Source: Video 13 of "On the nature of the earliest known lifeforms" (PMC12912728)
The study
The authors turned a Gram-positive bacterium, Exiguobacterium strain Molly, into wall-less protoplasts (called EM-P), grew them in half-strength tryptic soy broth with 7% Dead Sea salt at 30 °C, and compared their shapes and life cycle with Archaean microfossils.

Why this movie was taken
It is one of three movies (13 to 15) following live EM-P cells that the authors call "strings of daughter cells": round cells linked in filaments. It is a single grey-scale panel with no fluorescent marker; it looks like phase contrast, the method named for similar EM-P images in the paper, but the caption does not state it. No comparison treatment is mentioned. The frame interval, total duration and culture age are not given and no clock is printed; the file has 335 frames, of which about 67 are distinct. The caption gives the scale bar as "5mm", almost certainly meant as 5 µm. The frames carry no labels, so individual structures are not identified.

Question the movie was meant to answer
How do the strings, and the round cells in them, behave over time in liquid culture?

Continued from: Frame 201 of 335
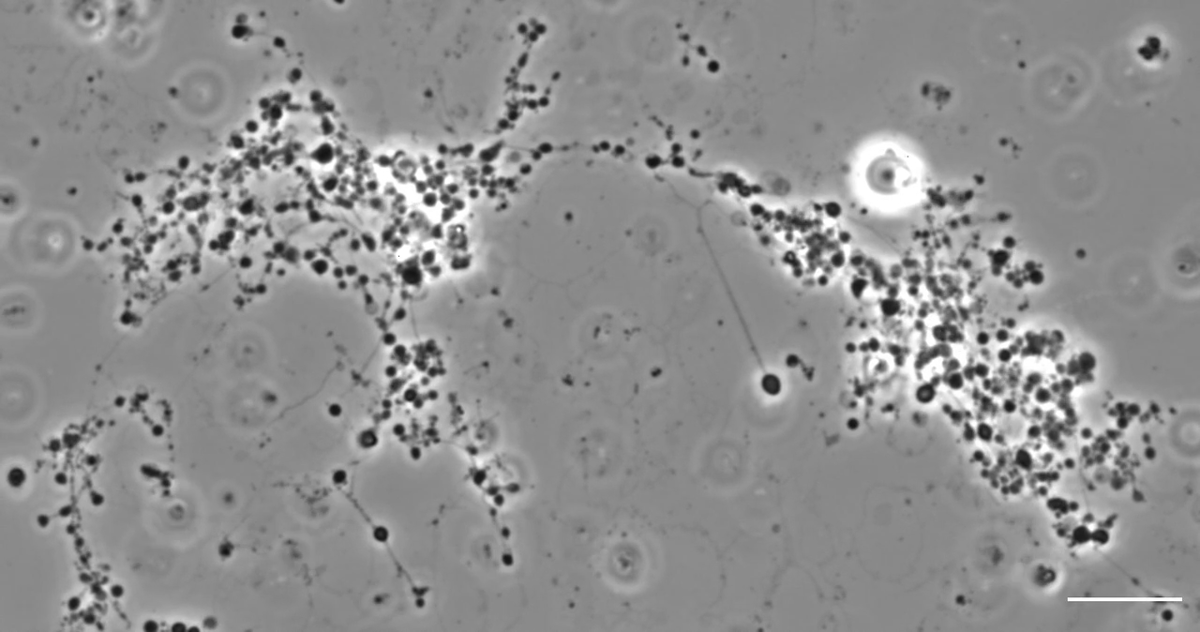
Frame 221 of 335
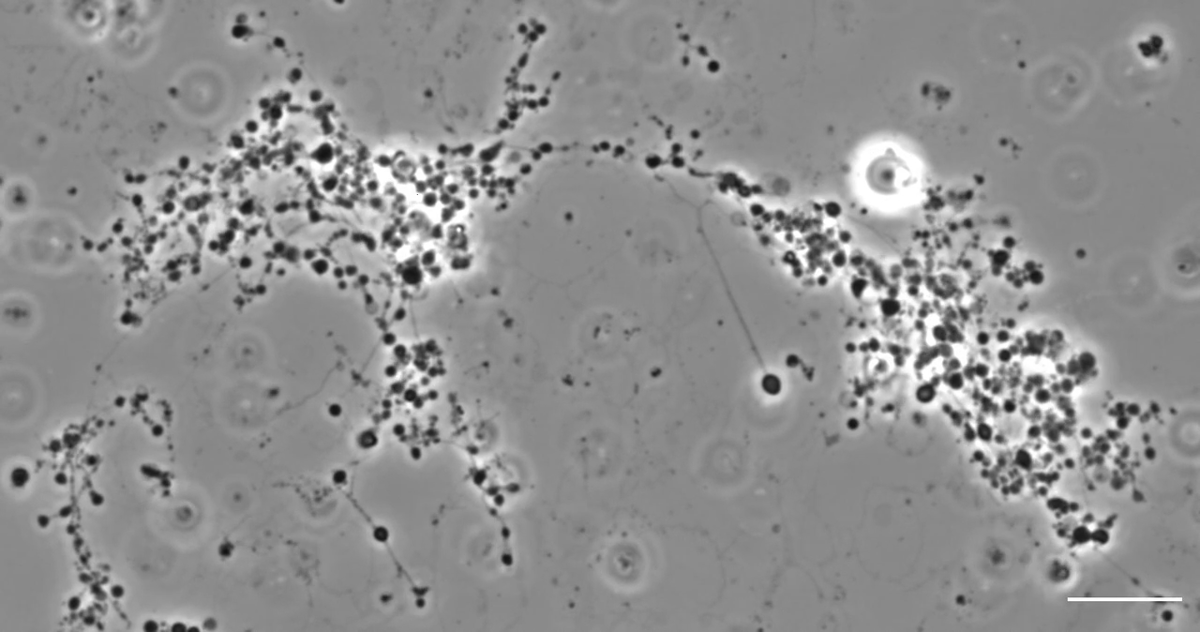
The strings remain an anchored, linked colony while the current carries loose cells past, with no visible growth, division or shedding. The bridge keeps its bead order, the large cell's thread neither shortens nor beads, and the joined cells at the right-hand mass's lower tip keep their narrow contact. Links that hold this long look like lasting connections rather than a brief stage of separation, although without a known frame interval slow growth remains possible.

The leading body below that mass advances about 0.6 µm and changes outline again, probably still turning or changing depth. Slower cells keep the same general heading: the blurred cell beside the far-left string moves about 0.3 µm and its dark neighbour about 0.2 µm. A small dark cell near the end of the thin string below the central branch also shifts about 0.3 µm while that string stays still, so it is probably unattached despite lying close by.

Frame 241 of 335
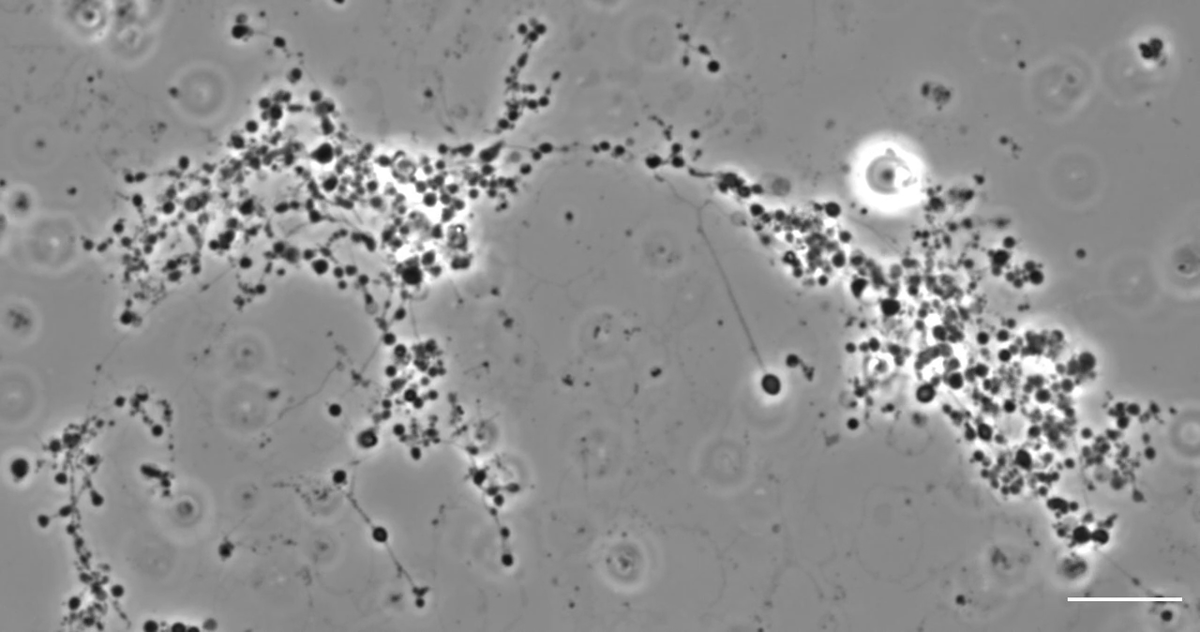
The strings still behave as one anchored colony, with no resolvable growth, division or shedding. The bridge, the large cell's thread and the joined cells at the right-hand mass's lower tip are unchanged, so these links persist as loose cells move around them.

Flow carries most loose cells but does not explain all of their movement. The leading body below the right-hand mass drifts on about 0.7 µm, becoming more blurred as it probably changes depth, and the paler body behind it moves about 0.4–0.5 µm the same way and changes outline. The small dark cell near the end of the thin string below the central branch advances about another 0.4 µm, so it is being carried by the flow and is not held by that string. At the far left, by contrast, the dark cell moves about 0.4 µm mostly across the drift, while a nearby blurred cell shifts the opposite way across it. Such divergent headings suggest Brownian motion or loose tethering added to the current.

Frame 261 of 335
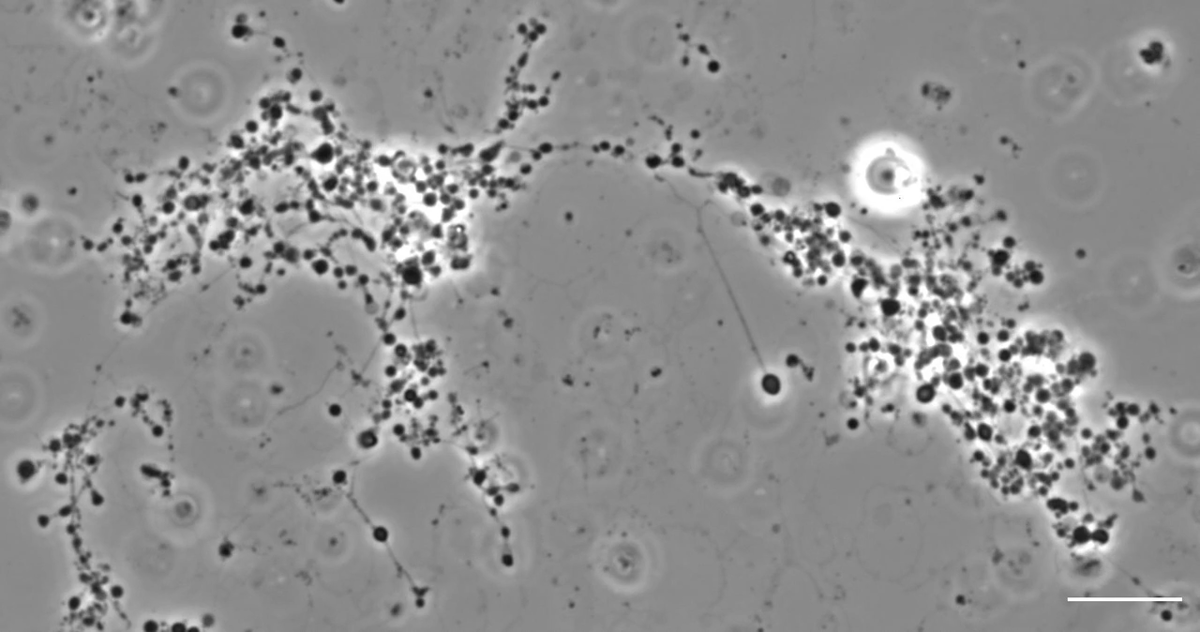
The strings remain one anchored, linked colony with no resolvable growth, division or shedding. The bridge, the large cell's thread and the narrow contact between the joined cells at the right-hand mass's lower tip all persist.

The loose cells now show how new neighbours can arrive without division. The leading body has drifted about 0.7 µm, flattening in outline and sitting just beneath the joined pair; it came from open medium, so it is not a bud from them. The paler body behind it follows more slowly and loses contrast. At the far left, the dark cell advances by about 0.3 µm along the drift toward the string, and a blurred cell moves about 0.4 µm. Their return to a shared heading suggests the earlier cross-drift motion was mostly Brownian jitter over the current. Neither approach shows attachment yet. The isolated group above the mass turns again, its lobes overlapping, as a linked cluster would.

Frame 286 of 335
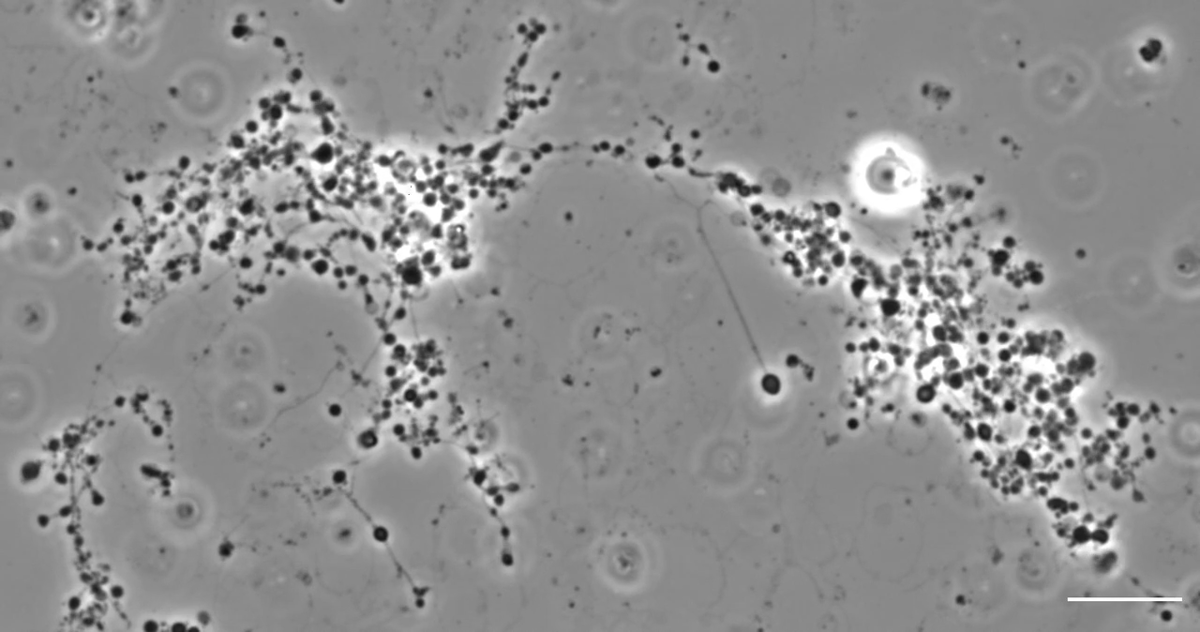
The strings remain anchored and linked, with no resolvable growth, division or shedding, and the interval now shows that passing close to the colony need not mean joining it. The leading body, which lay just beneath the joined pair at the right-hand mass's lower tip, slides on by about 0.8 µm instead of stopping there, becoming darker and more compact as it probably turns or changes depth. It may have passed at another level without touching, so this says little about how sticky the membranes are. The joined pair keeps its narrow contact, undisturbed.

The paler body behind it advances about 0.7–0.8 µm, faster than before, probably because it has moved into quicker fluid farther from a surface. Blurred cells at the far left and near the lower central string drift about 0.4–0.6 µm, while the dark cell beside the far-left string moves only about 0.2 µm and shows no clear capture. The isolated group above the right-hand mass pivots again, its lobes still together.

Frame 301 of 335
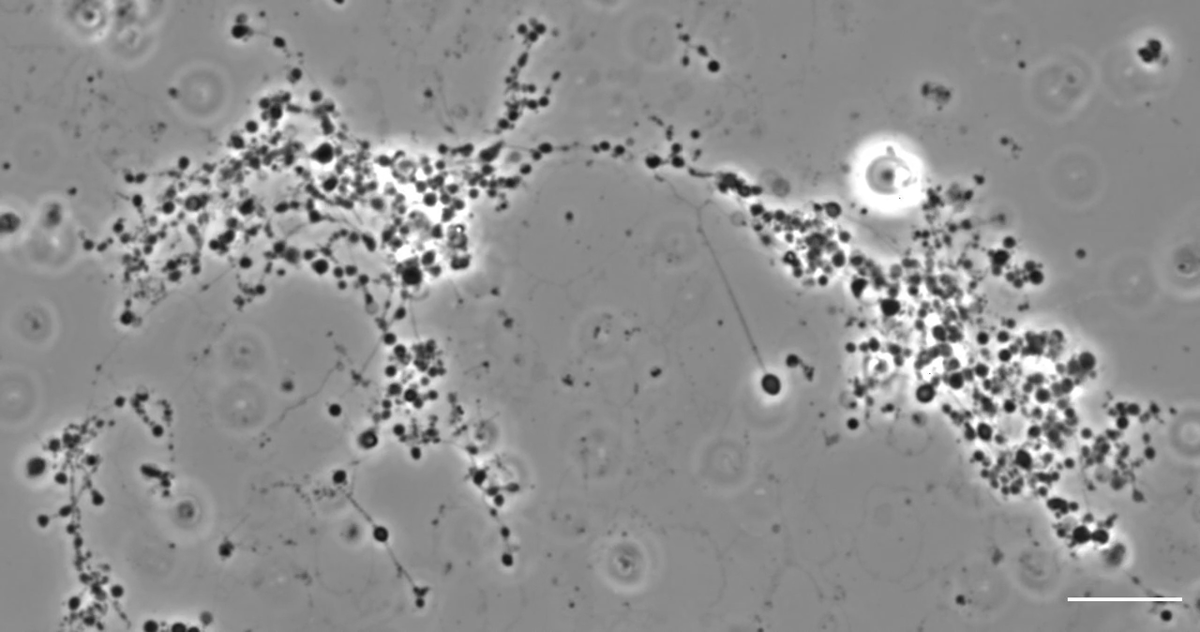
The anchored strings show no resolvable growth, division or shedding, but two changes show how drifting cells can imitate biological events. Beside the upper mass at the far left, a loose body drifts about 0.7 µm while its blurred, roughly round outline lengthens and becomes faintly two-lobed. A cell splitting in place could look similar, but a linked pair turning from end-on to side-on, or shifting in depth, is more likely because the change comes during transport and no separate daughter emerges. At the upper edge of the right-hand mass's neck, a large, uniformly dark cell has begun to pale in the middle. It keeps its size and place, and the halo of the loose body that has been crossing the neck now overlaps it, so superimposed images are likelier than loss of cytoplasm.

The leading body advances about 0.6 µm past the right-hand mass's joined pair, which keeps its narrow contact. The dark cell beside the far-left string moves about 0.3 µm closer but is not visibly captured. A small, unanchored cell left of the central branch shifts about 0.4 µm and blurs slightly, while the thin filament near it stays still.

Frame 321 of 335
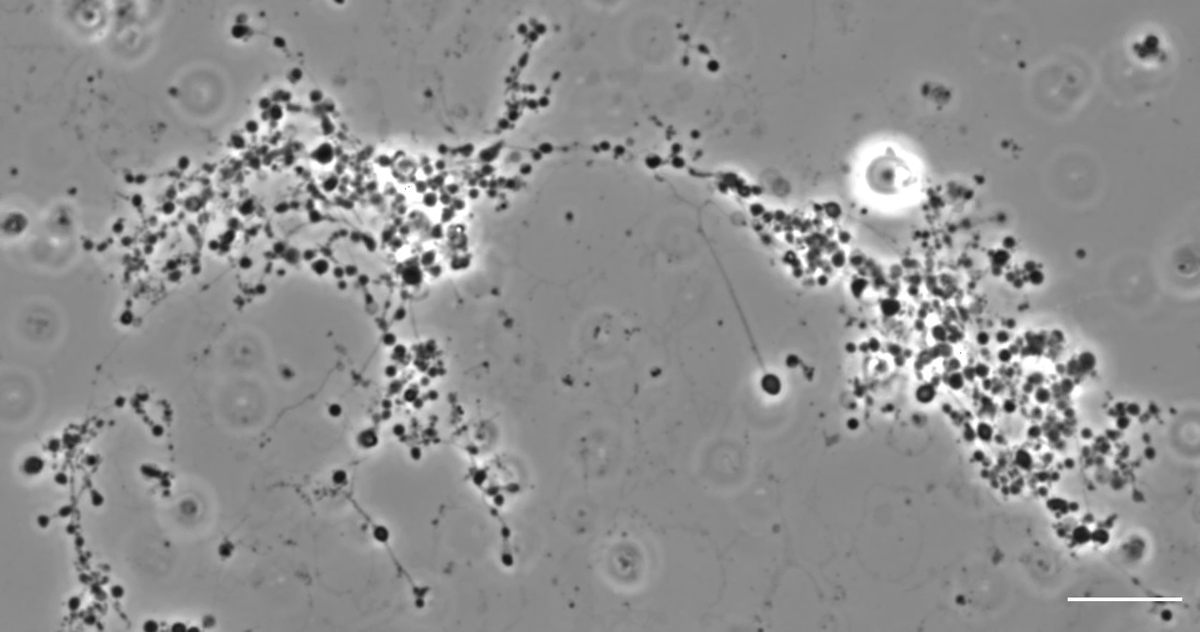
The anchored strings still keep their links, with no resolvable growth, division or shedding, and most of the loose cells beside them prove to be only passing. The leading body drifts another 0.8–0.9 µm and now lies clear of the joined pair at the right-hand mass's lower tip, becoming rounder and paler as it probably turns or changes depth. No thread is visible behind it, so the encounter left no detectable bond, and the pair keeps its narrow contact.

One encounter is less clear. On the thin string below the central branch, a blurred body comes up to the large bead and then stops short of it, shrinking to a small dark spot beside the string. It may be a cell coming into focus and meeting the string or a fine tether, but contact cannot be resolved. At the far left, the dark cell that had been nearing the string slips back about 0.2 µm, against the drift, so its approach was not progressive capture. The faintly two-lobed body beside the upper mass blurs without separating into daughters, which again favours turning or a depth change. The small unanchored cell left of the central branch shifts about 0.6 µm while the filament near it stays still.

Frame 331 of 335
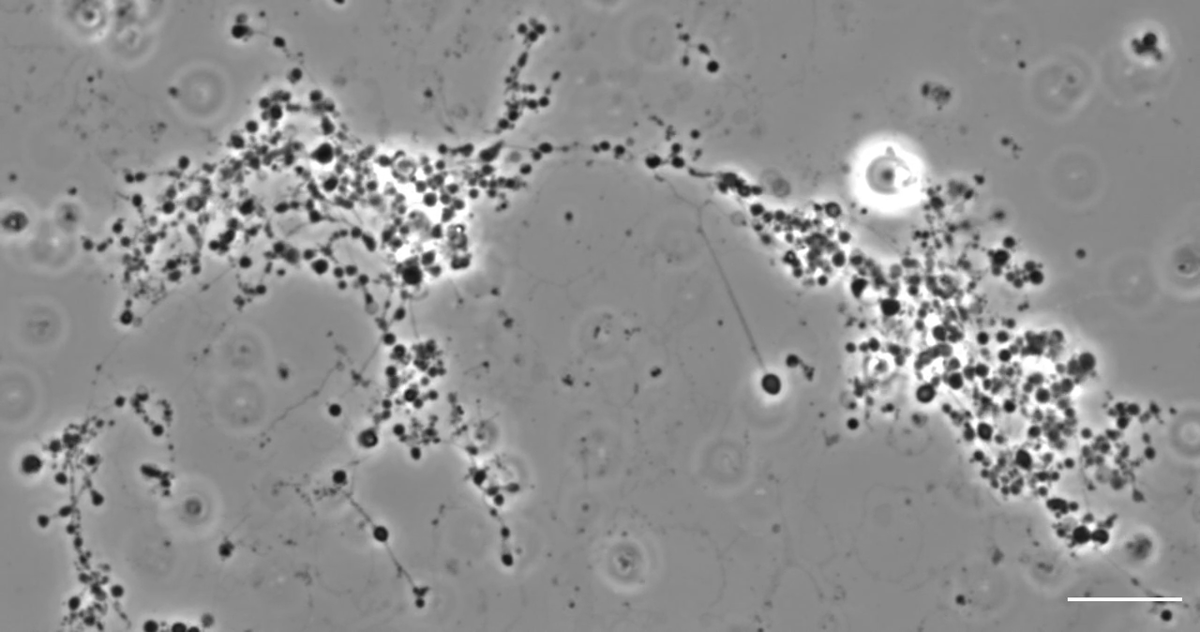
Almost at the end of the movie, the strings remain an anchored colony with no resolvable growth, division or shedding. The bridge, the large cell's thread and the narrow contact between the joined cells at the right-hand mass's lower tip all persist. Over the movie, then, these links behave as lasting connections under gentle flow, but without a frame interval this cannot distinguish dormant cells from slow-growing ones. The large cell at the upper edge of the right-hand mass's neck still looks pale in the middle, under the halo of the loose body crossing there, so it need not have lost contents.

The loose cells still move passively. The faintly two-lobed body beside the upper mass drifts about 0.3 µm and becomes more compact instead of separating, which further weakens a division reading. The leading body moves about 0.3 µm beyond the joined pair, its interior again uneven. The dark cell at the far left slips back slightly more, the small cell left of the central branch also reverses slightly, and the spot beside the thin string below the central branch stays there, shifting back only slightly. Brownian motion, or perhaps unseen tethers, probably acts alongside the current.

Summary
These wall-less *Exiguobacterium* protoplasts are bounded mainly by flexible membrane. In related wall-less bacteria, excess membrane lets cells tubulate, bead and split [PMC4244569]; these strings may have formed similarly, but they were already present at frame 1. From frame 1 to frame 331, two branching masses stayed joined by a beaded bridge, with no resolvable growth, division, fusion or shedding. Dark spots that could be followed throughout typically ended within about 0.01 µm of where they began, and seven well-resolved cells changed in dark area by no more than about 4%. A large cell stayed at the end of its smooth, roughly 7 µm thread, and the joined pair at the right-hand mass's lower tip kept its narrow contact. Short outer strings swayed by tenths of a micrometre, so some links are flexible.

Nearly all other movement was passive. Loose cells drifted in a shared direction at unequal rates, probably because flow is slower near the glass. One cell beyond the right-hand mass left the field between frames 121 and 141. A body below that mass travelled about 12 µm, passing the joined pair around frames 261–321 without visible attachment. At least two other bodies crossed the image of the right-hand mass, one over its outer lobe (about frames 1–141) and one through its neck (about frames 46–331), while the linked cells kept their arrangement. Brownian motion or unseen tethers probably explain the small reversals late in the movie (frames 321–331).

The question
The movie answers the question partly. It shows that established strings persist as an anchored, linked network in gently moving liquid: the bridge, thread and joined pair match in frames 1, 76, 186, 261 and 331. Individual round cells sway or drift, and changes resembling division or lost contents fit turning, changes in depth or overlap better (frames 186–201, 256–331 and 301–331). The authors' captions present movies 13–15 as stages in the detachment and fragmentation of strings; movie 13 itself shows intact strings, whereas movie 15 shows many scattered cells that shift relative to one another. Two loose bodies already overlapped strings at frame 1 and then drifted away. They were out of focus and no string lost a visible member, so they were probably passing, but earlier release cannot be excluded. The movie does not show how strings form or how daughters are released. The unknown frame interval means that the lack of growth could reflect dormancy or a short recording. Nor can it show whether the links contain shared cytoplasm or whether the cells are viable.

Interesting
1. *An unbeaded thread.* The large cell's thread stays straight and smooth while nearby filaments are beaded. It could be a membrane tube under too little tension to pearl, or one stiffened by internal material or wall remnants; models also make beads from local differences in membrane composition [PMC7018976]. Its persistence is clear; its composition is a guess. Membrane and peptidoglycan dyes, osmotic shifts and laser cutting would test this.

2. *Durable links between unequal cells.* Large and tiny cells coexist throughout, so cytoplasm, and perhaps DNA, may be shared unevenly. In *Listeria* L-forms, similar strands are flexible and stable, carry cytoplasm between cells, and can break under strong shear [PMC5123018]. The gentle flow here may be too weak to break the links, which is a guess. DNA and viability stains, photobleaching of a cytoplasmic dye across links and stepped increases in flow would test this.

3. *Passing without clear capture.* The drifting body passes the joined pair, and the one crossing the right-hand mass's neck can be followed by its halo until it overlaps a large cell and makes it look pale. Only the spot that stops beside the thin string below the central branch (about frames 306–331) might be captured, and focus or an unseen tether could explain it. Mixing two differently labelled populations under controlled flow, imaged in three dimensions, would show whether masses gain cells by adhesion.

